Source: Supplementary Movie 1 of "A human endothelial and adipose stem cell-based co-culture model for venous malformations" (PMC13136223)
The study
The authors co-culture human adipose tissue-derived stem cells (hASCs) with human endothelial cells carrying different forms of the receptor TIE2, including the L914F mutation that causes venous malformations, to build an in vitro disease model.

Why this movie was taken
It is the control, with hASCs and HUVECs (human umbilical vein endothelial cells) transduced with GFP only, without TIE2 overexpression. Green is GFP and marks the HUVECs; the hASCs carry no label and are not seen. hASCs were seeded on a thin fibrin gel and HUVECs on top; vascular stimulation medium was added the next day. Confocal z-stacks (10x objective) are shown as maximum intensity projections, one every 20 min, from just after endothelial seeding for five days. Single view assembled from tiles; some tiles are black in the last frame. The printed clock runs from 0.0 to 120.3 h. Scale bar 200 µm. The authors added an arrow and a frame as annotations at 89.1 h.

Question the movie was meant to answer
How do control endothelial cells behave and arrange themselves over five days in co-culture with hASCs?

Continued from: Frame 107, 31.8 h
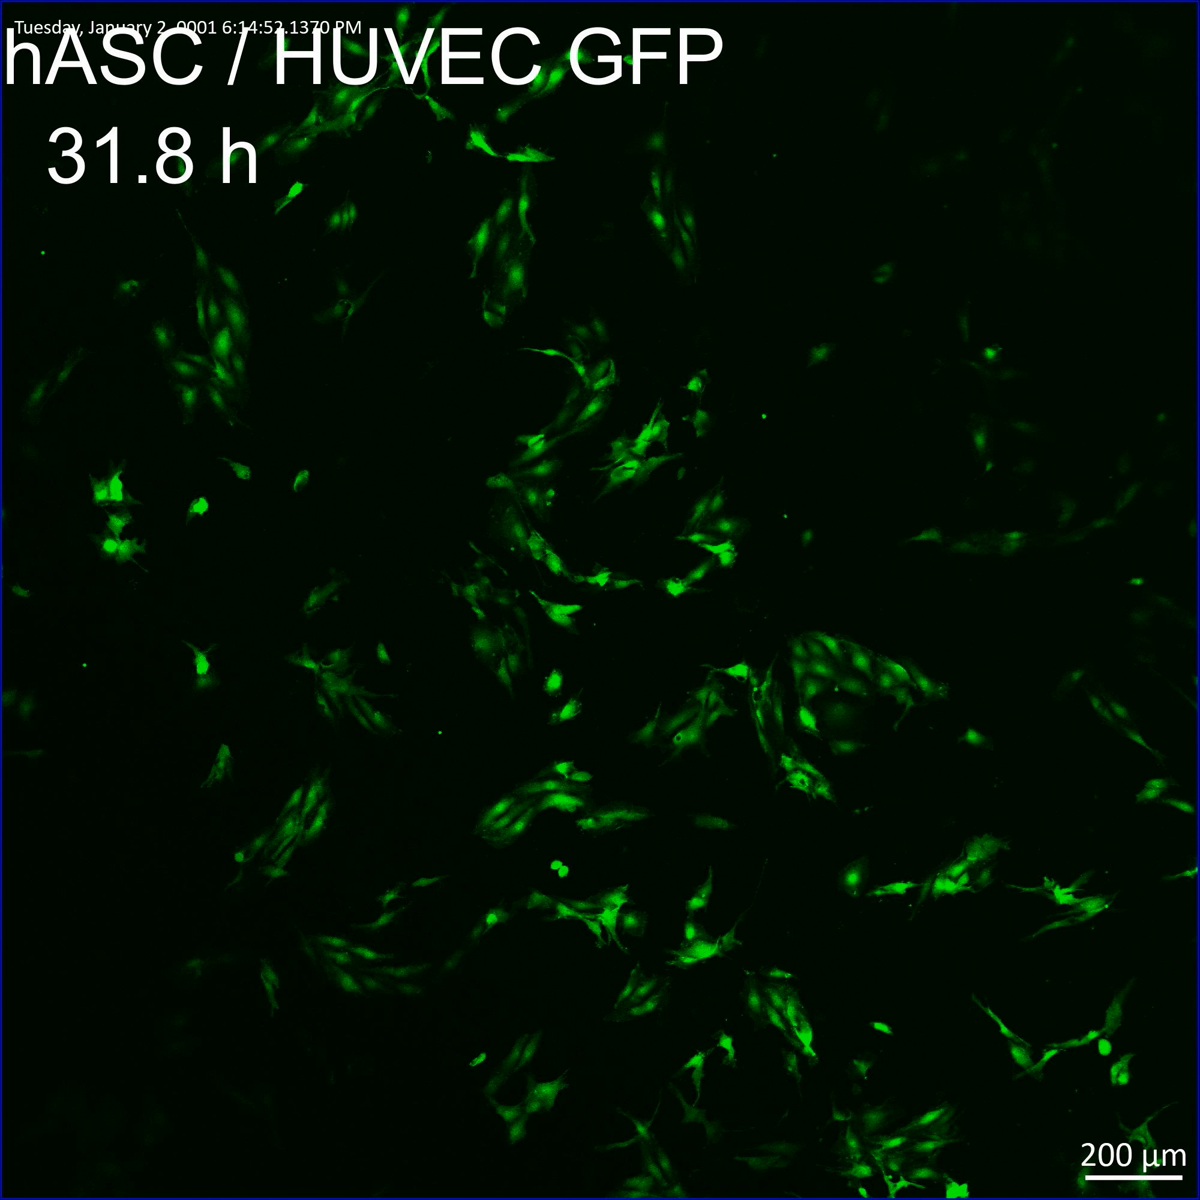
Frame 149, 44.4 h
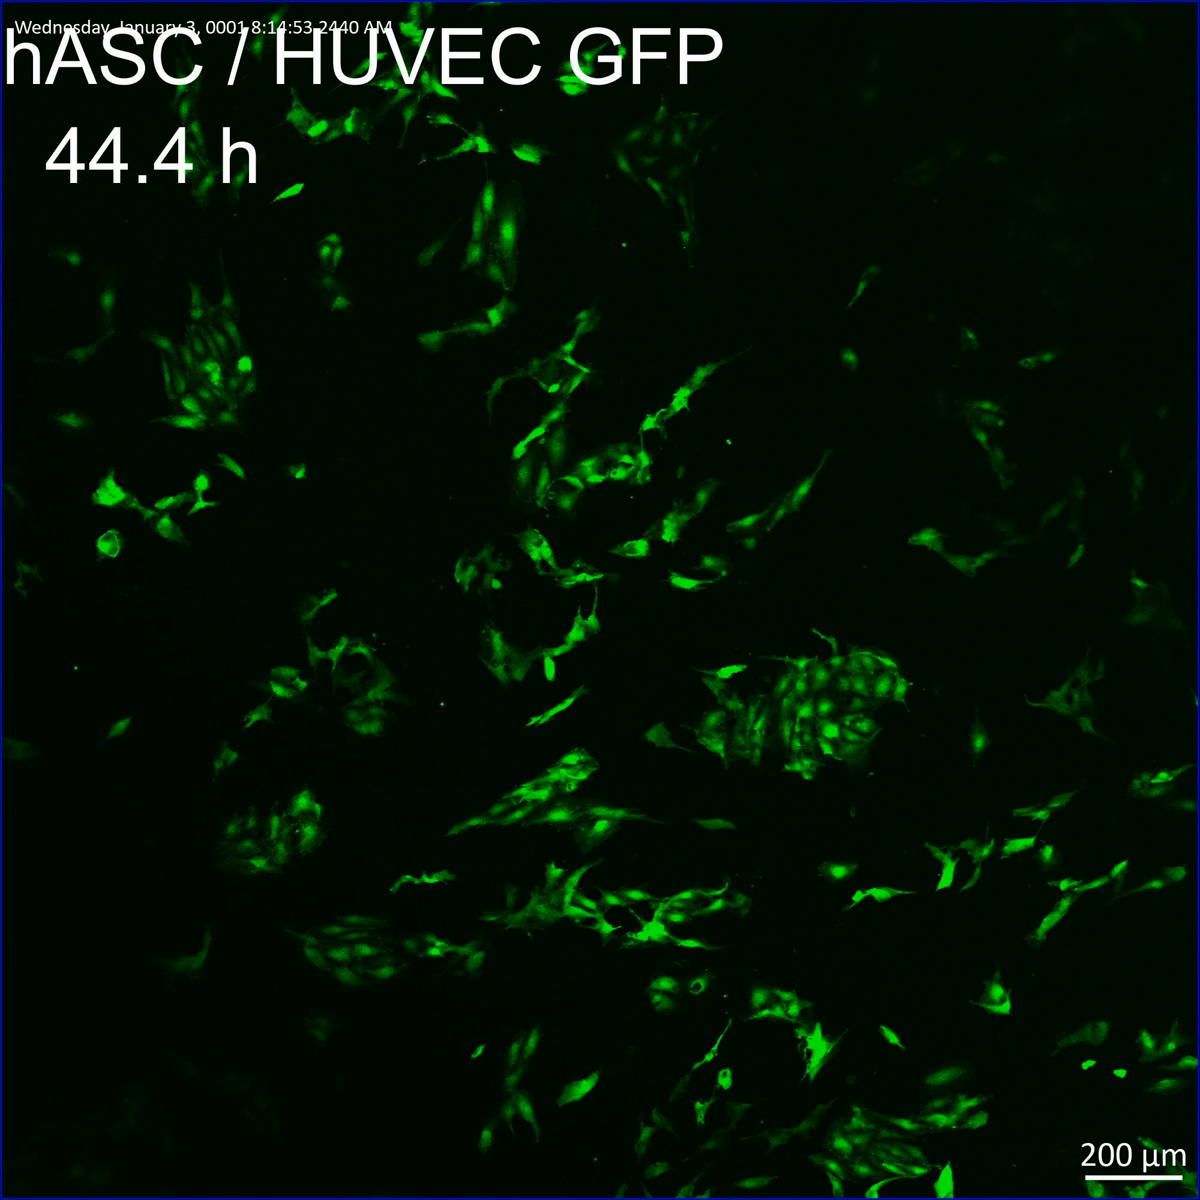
The endothelial cells are consolidating into cohesive islands, while the cords between them still form and break. The island right of centre filled in its dimmer patch by about 36–38 h, so that patch was probably thin or out-of-focus cells. It then drew closer to the spindles on its left, and by 42–44 h the two groups form one nearly continuous, rounded sheet. Its cells have shortened from parallel spindles into a cobblestone-like packing, as expected when junctional adhesion and crowding outweigh individual migration; division may add cells. Islands on the left also tightened.

The arc above the centre did not close: it split into short, oblique files, so its alignment was not yet a stable cord. Below the centre, two groups joined around a gap by 33.9 h. That gap collapsed by 36 h, and the cells stretched into a branched, roughly horizontal strand.

A few cells now surround small, dark, round spaces, possibly vacuoles or early lumens, though projection cannot distinguish these. There is still no field-wide network.

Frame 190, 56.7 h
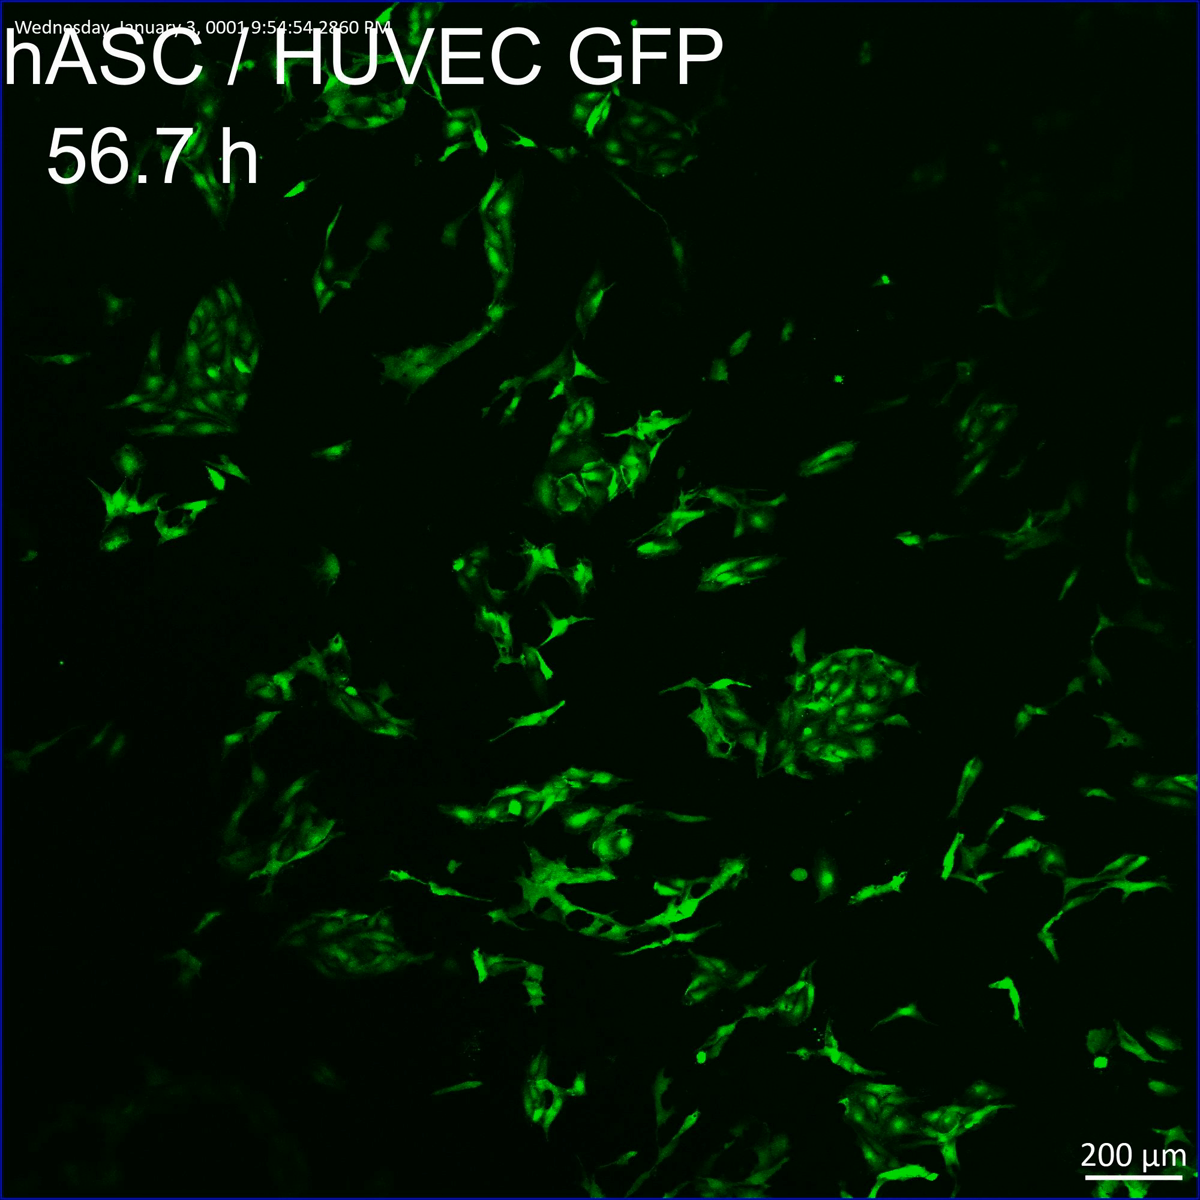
The endothelial cells are sorting by cohesion: some islands tighten while others open into branched groups. Right of centre, the dense core became rounder and smoother-edged by about 48–50 h. The cells on its left loosened into irregular, branching shapes and now touch it only through a narrow bridge, so the merger I described at 44.4 h was incomplete. Junctional adhesion and cortical tension probably hold the core, while its neighbours remain protrusive. The lower-left island also opened into splayed spindles.

Cords are gaining some length. Above the centre, a narrow file joined the oblique cells beneath it by about 54 h, forming a curved cord several cells long. The branched strand below the centre broke and rejoined, and now spans open gaps by thin bridges.

Hollows behave differently from place to place. One small ring below that strand disappeared after about 49 h. Just above the centre, however, several cells curl as bright crescents around rounded hollows roughly 40–90 µm wide, seen from about 47 h and still present. Dim GFP inside suggests thin cytoplasm stretched across or beneath them, so they could be cupped cells, large vacuoles or early lumens; a projection cannot decide.

Scattered round, bright cells may be entering mitosis or detaching. Cords remain local, without a connected network.

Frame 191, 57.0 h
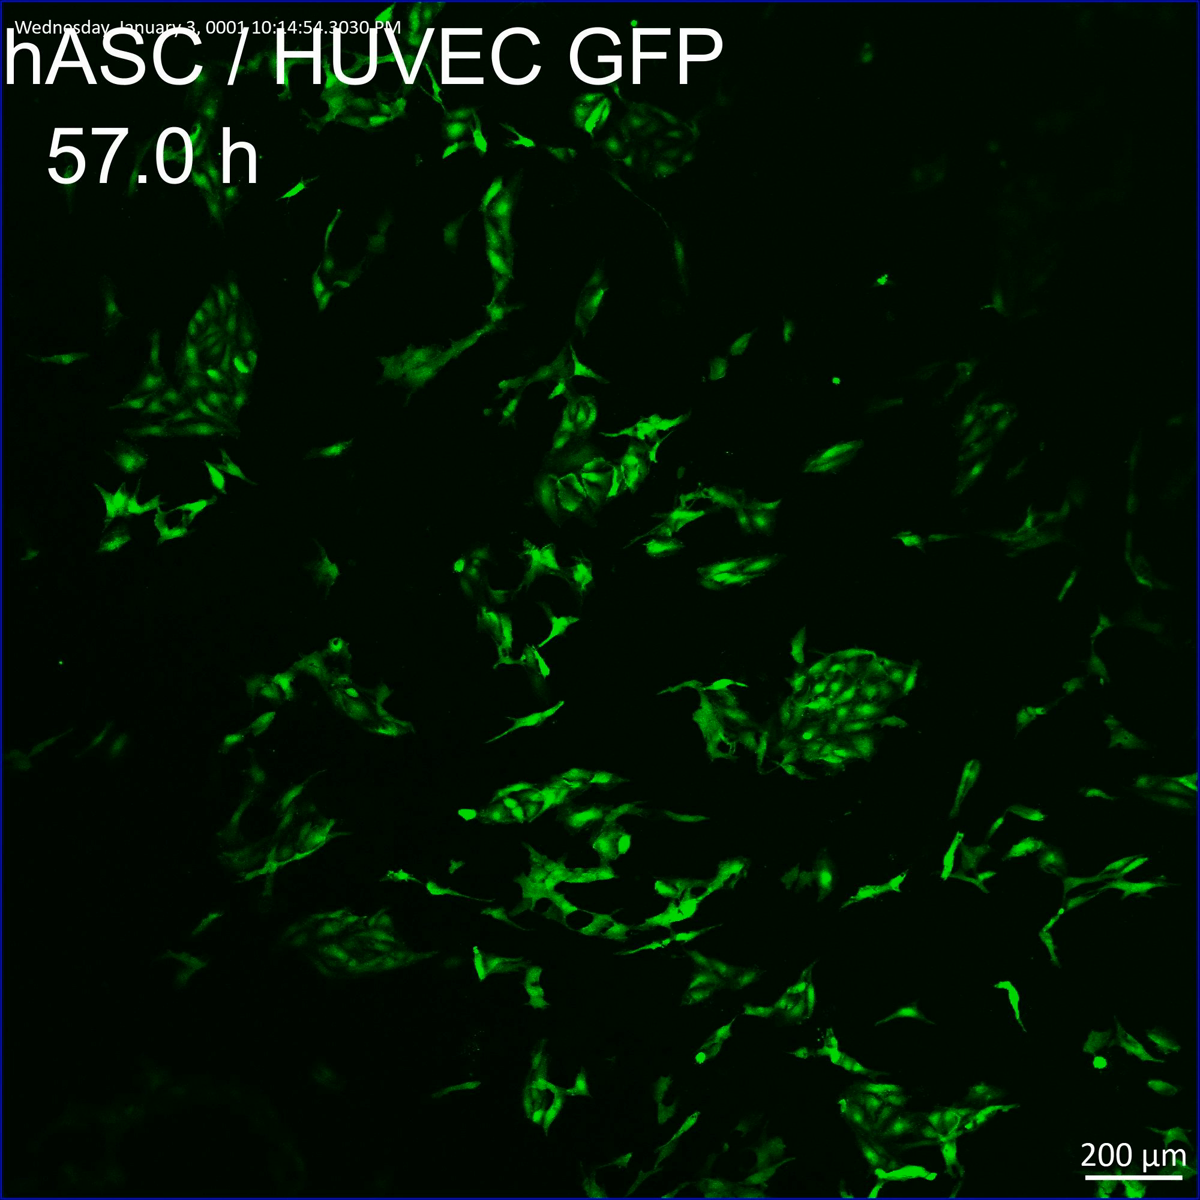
Over these 20 minutes the endothelial cells held their architecture while at least two of them divided, so islands and cords remodel over hours but a cell can split within one interval. Inside the group below the centre, the cell that was round and bright at 56.7 h is now two bodies lying side by side, still held within the group. To its right, the lone round cell has become two dim, spreading daughters beside their star-shaped neighbour. Division therefore adds cells both within groups and among single cells.

A compact bright body now sits at the left end of that group, where a spread cell lay before. That cell has probably retracted or rounded for mitosis in its turn.

The dense core right of centre, its narrow bridge to the looser cells and the curved cord above the centre all persist. The cord's junctions therefore hold for now, though earlier chains that looked settled later broke. The network remains unconnected.

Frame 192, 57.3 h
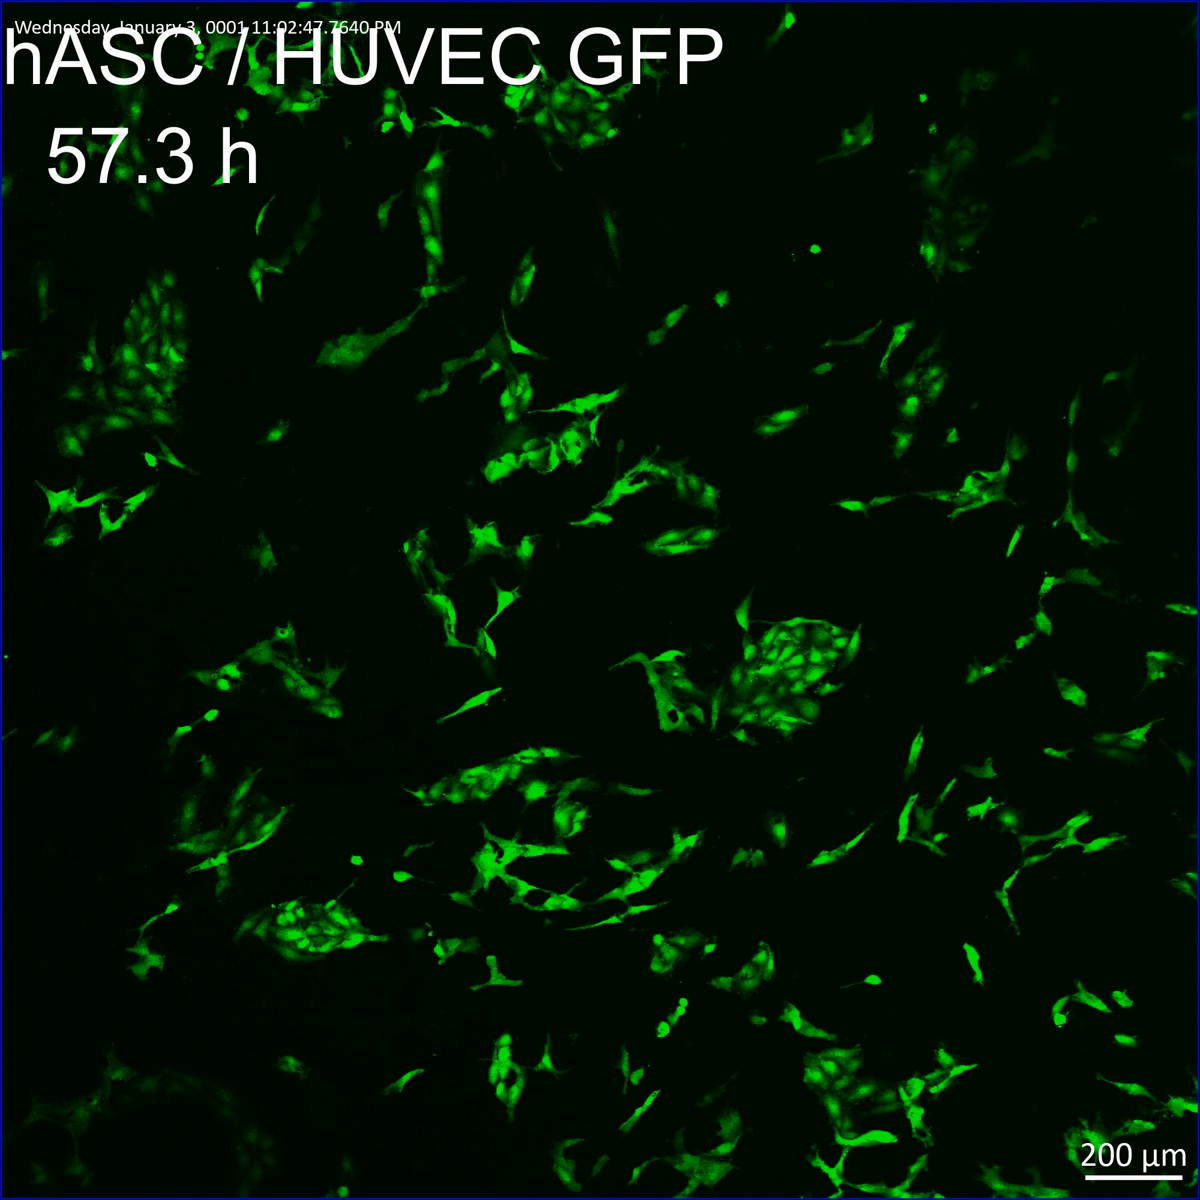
The endothelial islands and cords came through a handling step with their contacts mostly intact, which suggests firm adhesion. The whole culture shifted with a slight turn of about 2°, and the acquisition timestamp advanced about 48 min, so this displacement is not migration; a medium change is plausible. Previously dim groups at the upper right and lower left are now clearer, probably from refocusing, so those dark areas were not free of endothelium.

Allowing for the shift, the dense core and the curved cord persist. The cells above the centre changed more: their broad, flat edges drew in and left scalloped outlines, as if actomyosin contraction had outpaced spreading. Between the core and its looser neighbours, the bridge has thinned and may have parted beside one upright spindle. A sharp, round hole stands out among those neighbours, but it is not proof of a lumen.

The two daughters of the lone cell that divided to the right of the group below the centre now stand apart as separate cells. At that group's left end, a spread, pointed cell occupies the place of the compact body, which has probably re-spread. A few small round cells elsewhere may have retracted, detached or entered mitosis.

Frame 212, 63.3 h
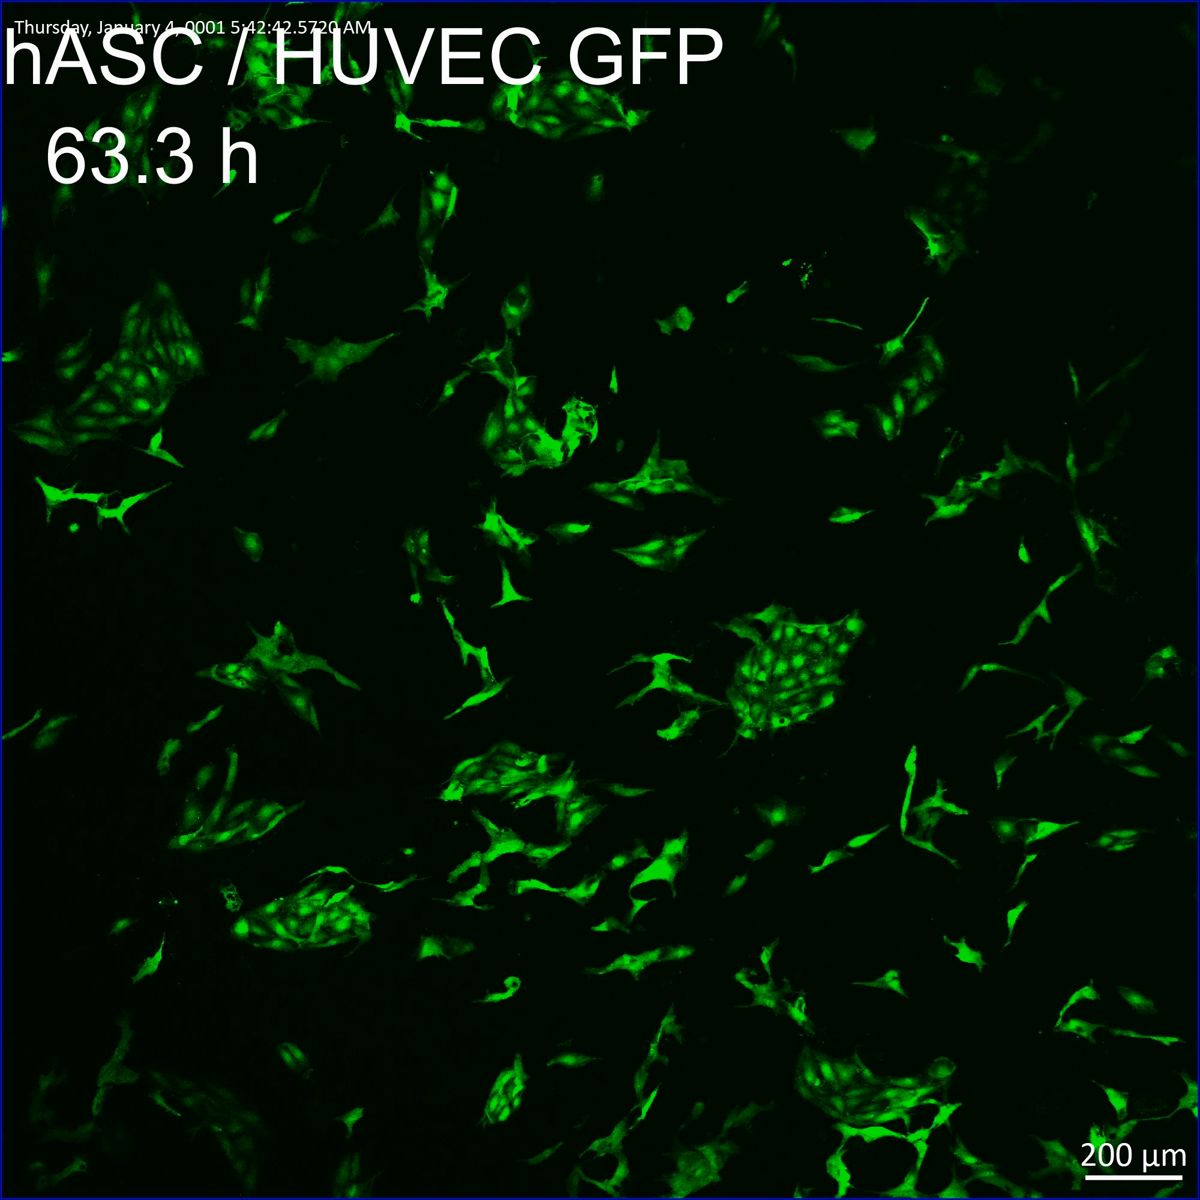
The endothelial cells are still trading contacts: compact islands hold while looser groups open and rejoin. The dense core right of centre keeps its cobblestone packing, but its left-hand neighbours detached by about 58–59 h. Their round hole then opened, splitting the group by 60.3 h, so it was not a stable lumen. By 62.4 h a thin arm from these cells reached the core again, showing that separation is reversible.

Below the centre, a cell curled around a gap joined the group above it by about 62 h, making one curved band, while the branched strand beneath broke into shorter pieces. Left of centre, separate spindles linked end to end by 63.3 h, a local cord gain. The upper-left island spread outward, whereas some cells above the centre contracted into a ragged, perforated clump, probably through actomyosin tension.

In the upper right, a long-rounded lone cell gave way to a cluster of specks by 62.4 h, suggesting apoptosis. There is no connected network.

